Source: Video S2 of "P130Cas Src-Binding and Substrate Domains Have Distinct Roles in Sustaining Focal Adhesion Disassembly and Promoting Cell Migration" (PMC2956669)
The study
The authors put wild-type or signalling-mutant p130Cas back into mouse embryo fibroblasts lacking it (Cas −/−), scratch a confluent monolayer on fibronectin-coated glass, and film cells at the wound edge to test what two p130Cas regions, the substrate domain and the Src-binding domain, do in migration, leading-edge and adhesion dynamics.

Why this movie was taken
It shows a representative cell expressing the 15F/mPR double mutant, in which all fifteen substrate-domain YxxP tyrosines are changed to phenylalanine and the Src SH3-binding motif is disrupted. A companion movie shows a wild-type p130Cas cell. The cell transiently expresses low levels of mCherry-paxillin, which marks focal adhesions (bright in this greyscale image). Single panel, live wide-field fluorescence, 100× oil objective, 37 °C. 120 frames, one every 60 s (about 2 h); imaging in these experiments began on average about 2.5 h after wounding. No clock or scale bar in the frames.

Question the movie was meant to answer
How do individual focal adhesions behave over time in a cell whose p130Cas carries both mutations?

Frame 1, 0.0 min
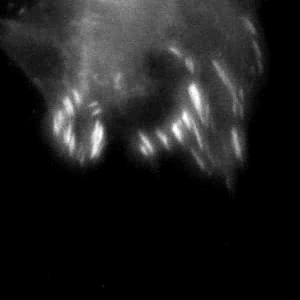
This fibroblast at the wound edge grips fibronectin through large, elongated focal adhesions, a pattern that suggests mature contacts under actomyosin tension. In each adhesion, integrins bind fibronectin outside the cell, and adaptors such as talin, vinculin and paxillin couple them to actin inside. In migrating fibroblasts generally, small adhesions form under the advancing lamellipodium; some disassemble within minutes, while others grow under tension and must later be released. p130Cas helps drive this cycle: Src, docked on it directly or through FAK, phosphorylates the YxxP tyrosines, which recruit Crk and DOCK180 to activate Rac and actin assembly. The 15F/mPR protein can still reach adhesions, in principle, but lacks both those tyrosines and the direct Src-docking motif, so the movie asks how adhesions form, persist and disassemble without those signals.

mCherry-paxillin concentrates in streaks clustered in two lobes facing the wound, with a concave, adhesion-poor edge between them. Most streaks point roughly toward the wound, as expected if stress fibres pull on them from behind, while those along the flank follow the cell margin. Few small, dot-like adhesions line the front, so broad protrusion is not obvious. Diffuse paxillin marks the thicker cell body. One frame cannot reveal adhesion age or turnover.

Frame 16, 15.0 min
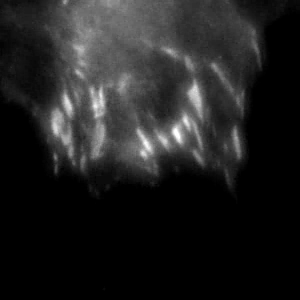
The mutant cell keeps most of its large adhesions in place for the full 15 min while its edge begins to advance between them. In the lobe nearer the middle of the wound-facing flank, the main streaks hold position and shape, so these contacts turn over slowly, as might be expected if p130Cas-dependent disassembly signals are missing; the wild-type cell is needed to judge that.

The sharpest change comes after about 12 min. A thin lamella fills the concave edge between the lobes, with faint paxillin spots near its new margin that may be nascent adhesions. At the same time, the large adhesion bordering that gap loses about half its paxillin in three minutes, and the two short oblique contacts behind it give way to longer streaks aligned with the protrusion. Probably the contractile bundle spanning the gap slackened or broke, redirecting pull on these adhesions. The contact across the gap dims too, by nearly a third, as a local loss of tension would predict, while the rest of the far lobe and the chain on the opposite edge stay bright, arguing against bleaching or general defocus. Protrusion and local remodelling are therefore still possible without these p130Cas signals.

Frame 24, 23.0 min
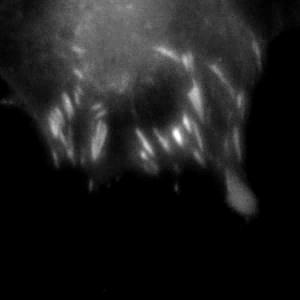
The mutant cell passes its advance sideways along the front while most of its main adhesions stay put. The bright contacts in the wound-facing lobe remain anchored, as does the large triangular one behind them, supporting slow turnover of mature adhesions.

Protrusion moves from the gap to the edge ahead of the wound-facing lobe at about 16–18 min, and from 19 min the far corner swells. Diffuse paxillin drains from the gap, but the edge there keeps most of its gain as a very thin lamella with small paxillin foci along its rim. One of these foci brightens steadily, so it is probably a nascent adhesion beginning to mature. The aligned streaks fade and the two oblique contacts reappear, so those were probably masked rather than replaced. The large adhesion beside them is sharply outlined again but regains only part of the paxillin it lost, so its abrupt dimming was lasting remodelling and not just overlying cytoplasm.

The corner becomes a rounded bulb with diffuse paxillin and no resolved adhesions. It is probably a bleb-like bulge pushed out by contractile pressure rather than an adhesive lamellipodium, though a thick ruffle could look similar. The neighbouring flank adhesion dims.

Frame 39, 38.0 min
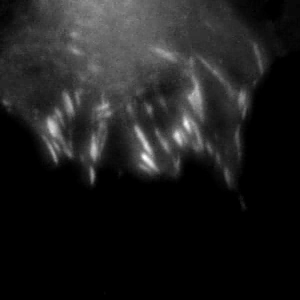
The mutant cell gains little ground, but it strengthens some contacts at its front while slowly dismantling parts of older ones. The small front focus that arose in the new lamella, ahead of the large adhesion, elongates and roughly doubles its paxillin between 24 and 33 min, and the weak cluster in the wound-facing lobe consolidates into a bright streak. Adhesions can therefore still mature over a quarter of an hour or so, probably under stress-fibre pull, without these p130Cas signals.

The large adhesion, already dimmer than at the start, keeps its outline until about 33 min, then loses paxillin along one side, leaving a narrow strip, while the contacts behind it merge into an irregular patch. This second loss is gradual and partial, more like remodelling than clean release. The triangular adhesion persists, but the patch above it fades.

The corner bulb shrinks by 30 min, leaving a thin tail, probably a retraction fibre, with adhesions along its margin. Its roughly ten-minute life is long for a classical bleb, weakening my earlier reading.

At 38 min small streaks show abruptly well behind the front, either new contacts or, since they appear within a minute, ones previously obscured.

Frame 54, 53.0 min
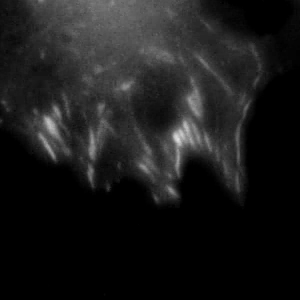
The mutant cell makes another rapid advance, and this time it keeps a clear foothold. From about 43 min a thin lamella fills the gap between the lobes, bulging furthest near 48 min; a thick paxillin-rich rim marks its retreat at 49 min, while extension passes to the tip ahead of the wound-facing lobe and then toward the corner. By 53 min the middle has withdrawn to roughly half its gain, whereas the tip, where small new contacts form, keeps most of it. Protrusion and adhesion assembly therefore remain possible, and the edge holds best where contacts form; weak Crk–DOCK180–Rac signalling might explain why the rest slips back.

Behind that tip, the bright streaks that consolidated earlier lose between a third and two thirds of their paxillin from about 45 to 52 min and stay faint after the diffuse paxillin clears, so they are probably disassembling or losing tension. Adhesions beside the notch stay bright and in place, as does the main far-lobe contact, arguing against bleaching. Turnover is thus uneven rather than uniformly blocked.

The small streaks seen at 38 min fade by about 46 min, as the paxillin-poor zone that has lain there since the start clears and rounds up, perhaps thin cytoplasm or a vacuole. The corner's tail shortens, and paxillin forms a continuous line along the flank, probably following a tensed edge bundle.

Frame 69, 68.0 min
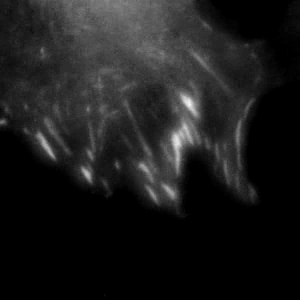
The mutant cell now strengthens its newest footholds while dismantling selected older contacts behind them. The two small adhesions at the tip stay anchored for the full 15 min, lengthening and brightening in line with the likely pull of stress fibres. Adhesion maturation therefore still proceeds without these p130Cas signals, though the edge beyond gains only a thin spike.

In the far lobe, the rear bright adhesion fades between about 56 and 62 min, and its front neighbour then brightens. Similarly, the long streaks between the lobes dim as a compact contact ahead of them intensifies. This gradual, front-biased exchange supports turnover that is uneven, not blocked. Beside the notch, the marginal strip thickens and the triangular adhesion loses its broad rear part and condenses into a dense streak, probably under sustained local tension.

A thin streak extends rearward from the tip region as the paxillin-poor zone shrinks; it may be an elongating fibrillar-type adhesion, or one simply unmasked. The corner pushes out a small bulge from 56 min, with little lasting advance.

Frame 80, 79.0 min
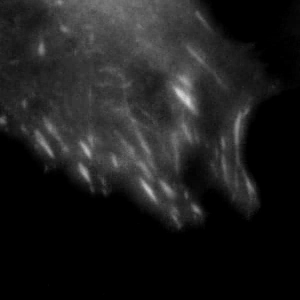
The mutant cell converts a thin spike into an adherent protrusion. The tip fans out beside the notch by 74 min, paxillin foci show within it at 77 min, and by 79 min they are short adhesions ahead of the older pair. Adhesion assembly can thus follow protrusion within minutes without these p130Cas signals. One of that older pair lengthens while the compact contact behind it fades, continuing the front-biased exchange.

As faint lamella spreads into the notch, the bright contacts at its margin blur into a diffuse glow at 77 min, then drop to weak strips by 79 min, less than half their earlier signal. Probably tension along the concave edge relaxed, releasing paxillin; alternatively, thick, bunched cytoplasm flattened and removed overlying signal. The gap-bordering adhesion regained only part of its paxillin after a similarly abrupt loss early on, so the fate of these contacts is open. The triangular adhesion nearby stays bright, so the loss is local. It is not fully fixed, however: it slides a short way toward the cell body, and a second streak forms behind it from about 70 min, as expected of a contact creeping under inward pull.

In the far lobe, a small contact just behind the front enlarges, so growth is not confined to the newest edge. The corner also gains a marginal streak as it extends slightly.

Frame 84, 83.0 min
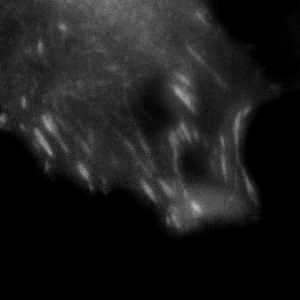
The mutant cell sends a surge of diffuse paxillin along its front and bridges the notch, joining its newly adherent tip to the corner. The signal first floods the far lobe and the front between the lobes at 80–82 min, then drains there as faint lamella links tip and corner and a broad band fills the bridge by 83 min. That order suggests a protrusive or cytoplasmic wave travelling sideways, as in the first advance, when gap, lobe front and corner followed in turn. Edge extension can therefore be fast without these p130Cas signals, but the band contains no clear adhesions of its own and probably hangs between the two anchored ends.

Behind it, short oblique contacts sharpen along the old notch margin beside a paxillin-poor zone, so the loss at 79 min was at least partly masking or temporary dimming.

In the far lobe, as the surge passes, the rear member of one adhesion pair fades while its front partner persists, and the compact contact nearby nearly vanishes. Yet the rear contact of the outermost pair enlarges, so front bias is not strict. The triangular adhesion dims but keeps its shape; several neighbours dim too, so slight defocus could contribute.

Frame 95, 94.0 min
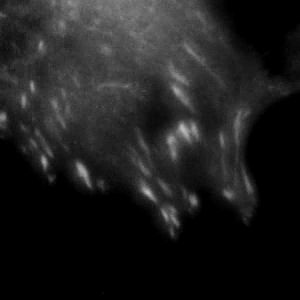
The mutant cell loses the bridge across its notch but keeps the footholds at either end. The unsupported edge bows inward by 85 min as the diffuse paxillin passes on into the corner, which pushes out briefly at 85–88 min, and the bridge has mostly withdrawn by 90 min, confirming that this rapid advance was not stabilised. A focus that appears within the bridge near the corner at 85 min persists at the withdrawn edge, while its partner on the tip side shifts slightly rearward, perhaps sliding under tension. The outer tip adhesions persist and slightly brighten, so anchored protrusion survives.

As the bridge retracts, the oblique contacts on the old notch margin thicken into a bright arc, roughly doubling their signal. Diffuse paxillin is draining then, so this is probably real reinforcement under renewed pull, and their dimming at 79 min was not permanent disassembly.

In the far lobe, the outermost rear contact that enlarged earlier has nearly gone and its partner thins, while smaller contacts ahead brighten, so front-biased exchange resumes. The triangular adhesion, which has now crept toward the cell body by about half its own length, begins to lose paxillin after about 90 min. A transverse streak emerges behind it from about 87 min, possibly paxillin along an actin bundle.

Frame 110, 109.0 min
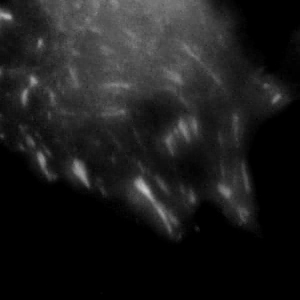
The mutant cell dismantles one of its longest-lived contacts while building larger anchors at its front. The triangular adhesion behind the notch fades through the whole interval, losing about a third of its remaining paxillin by 99 min and half by 109 min, when only a faint trace is left. It now dims in place without sliding, so it probably disassembles as tension falls. Mature adhesions can thus be removed without these p130Cas signals, though this one lasted well over an hour. The oblique contacts on the old notch margin also lose about a third of their signal after 100 min.

A new surge of diffuse paxillin crosses the front: it lights the far lobe at 98–100 min, where long oblique streaks show briefly behind the edge, reaches the tip and bridges the notch around 102 min, and swells the corner by about 107 min. The bridge has partly withdrawn by 106 min, repeating the earlier failure to stabilise where contacts are sparse. At the tip, the bright inner contact and the outer cluster lengthen into one nearly continuous streak by 104 min, probably under sustained stress-fibre pull.

The thin process on the far flank broadens into a small pointed protrusion, where paxillin foci appear from about 98 min; one brightens into an adhesion, so assembly is not confined to the tip.

A second transverse streak forms by 106 min, parallel to the first, which has stayed put. That argues against rearward-flowing arcs and suggests anchored bundles or adhesions.

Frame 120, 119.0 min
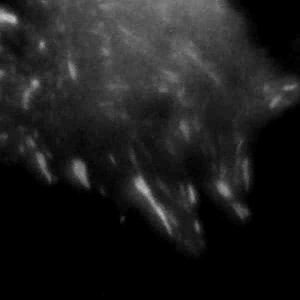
The mutant cell ends the movie still trading contacts locally: it adds small adhesions at its protrusions while paxillin leaves a long-lived group behind the notch. The oblique contacts there, already weakened, hold until about 114 min, collapse toward one central streak by 116 min and are faint by 119 min, probably as local tension falls. Because this group has dimmed and recovered before, permanent disassembly is unproven. The transverse streaks also fade in place, so they were more transient than "anchored" implied.

At the tip, lamella spreads past an isolated focus that stays put and elongates, while the long streak beside it hardly changes. The far-flank protrusion gains a further adhesion at its outer edge from about 112 min. The corner draws in its thin point but keeps its adhesions. A contact deep in the far lobe sharpens as a neighbour fades.

Over two hours, adhesions therefore form, mature and sometimes disassemble without these p130Cas signals, but many large ones persist. The front has crept forward unevenly, by little more than the length of one of its largest starting adhesions, keeping ground mainly where contacts formed. Whether turnover is slower than normal requires the wild-type movie.

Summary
This fibroblast holds fibronectin through integrin adhesions whose paxillin-rich plaques link to actin. New contacts can form under protruding lamella, enlarge, probably under actomyosin pull, and later disassemble. In normal cells, p130Cas phosphorylation feeds Crk–DOCK180–Rac signalling into this cycle and promotes adhesion turnover (PMC2553404, PMC5092051); here both its substrate tyrosines and its Src-docking motif are disabled.

The mutant cell started with large, elongated adhesions, most of which held for the first 20–30 min, although the one bordering the gap lost about half its paxillin at 12–15 min and never fully regained it. The cell then exchanged contacts locally: a front focus formed near 15 min and matured by 33 min, while some older streaks dimmed from 45 min. A thin spike fanned out at 74 min and carried short adhesions by 79 min; with an older contact, these formed one long streak by 104 min. The triangular adhesion lasted from the start until about 90–109 min, creeping toward the cell body before it faded. Rapid edge advances (12–18, 43–53, 81–90, 100–109 min) partly withdrew, most completely where adhesions were sparse, yet the front ratcheted forward by little more than one large adhesion's length.

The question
Adhesions in this doubly mutated cell still form, mature and disassemble, but many large ones persist for tens of minutes, and turnover is uneven. The triangular adhesion shows this best: present at 0, 38, 68 and 94 min, nearly lost by 109 min. Tip contacts show assembly and growth between 68, 94 and 119 min, and a far-lobe contact stays bright from 94 to 119 min. Losses were mostly gradual, with abrupt exceptions at 12–15 and 77–79 min.

The companion wild-type cell behaves differently. It replaces large contacts with many small ones as it spreads early on, and advances nearly twice as far in 20 min as the mutant does in two hours. After 20 min, about two thirds of the mutant's adhesions still overlap an adhesion, against roughly one to two tenths in the wild-type cell during its first hour; allowing for sliding narrows the gap without closing it. This fits slow release of mature adhesions when p130Cas cannot signal, but it is one cell of each kind, it cannot separate the two mutations, and diffuse paxillin or defocus sometimes obscured adhesion fate.

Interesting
1. Protrusion and diffuse paxillin repeatedly swept sideways in the same direction, from the gap or far lobe, past the tip, to the corner in about 7–9 min (near 13–22, 47–56, 80–88 and 98–107 min). Protrusive excitability, or pressure-driven cytoplasm, may travel along the edge. Moderate confidence in the order, low in the cause. Test: F-actin and membrane markers with a Rac biosensor, plus myosin inhibition.

2. Lamella bridged gaps but slipped back, whereas protrusions that gained adhesions usually held. Anchoring, rather than protrusion itself, may limit advance. Moderate confidence in the pattern, low in the cause, since sparse adhesions could result from the withdrawal. Test: locally photoactivate Rac in wild-type and mutant cells while imaging adhesions.

3. Contacts along the old notch margin fell to less than half their signal at 79 min, recovered by 88–94 min, weakened after 100 min and faded by 119 min. Paxillin may leave and return to a persistent integrin site as tension changes. Low to moderate confidence, because overlying cytoplasm could mask them. Test: TIRF of paxillin with integrin and a vinculin tension sensor, plus acute myosin inhibition.

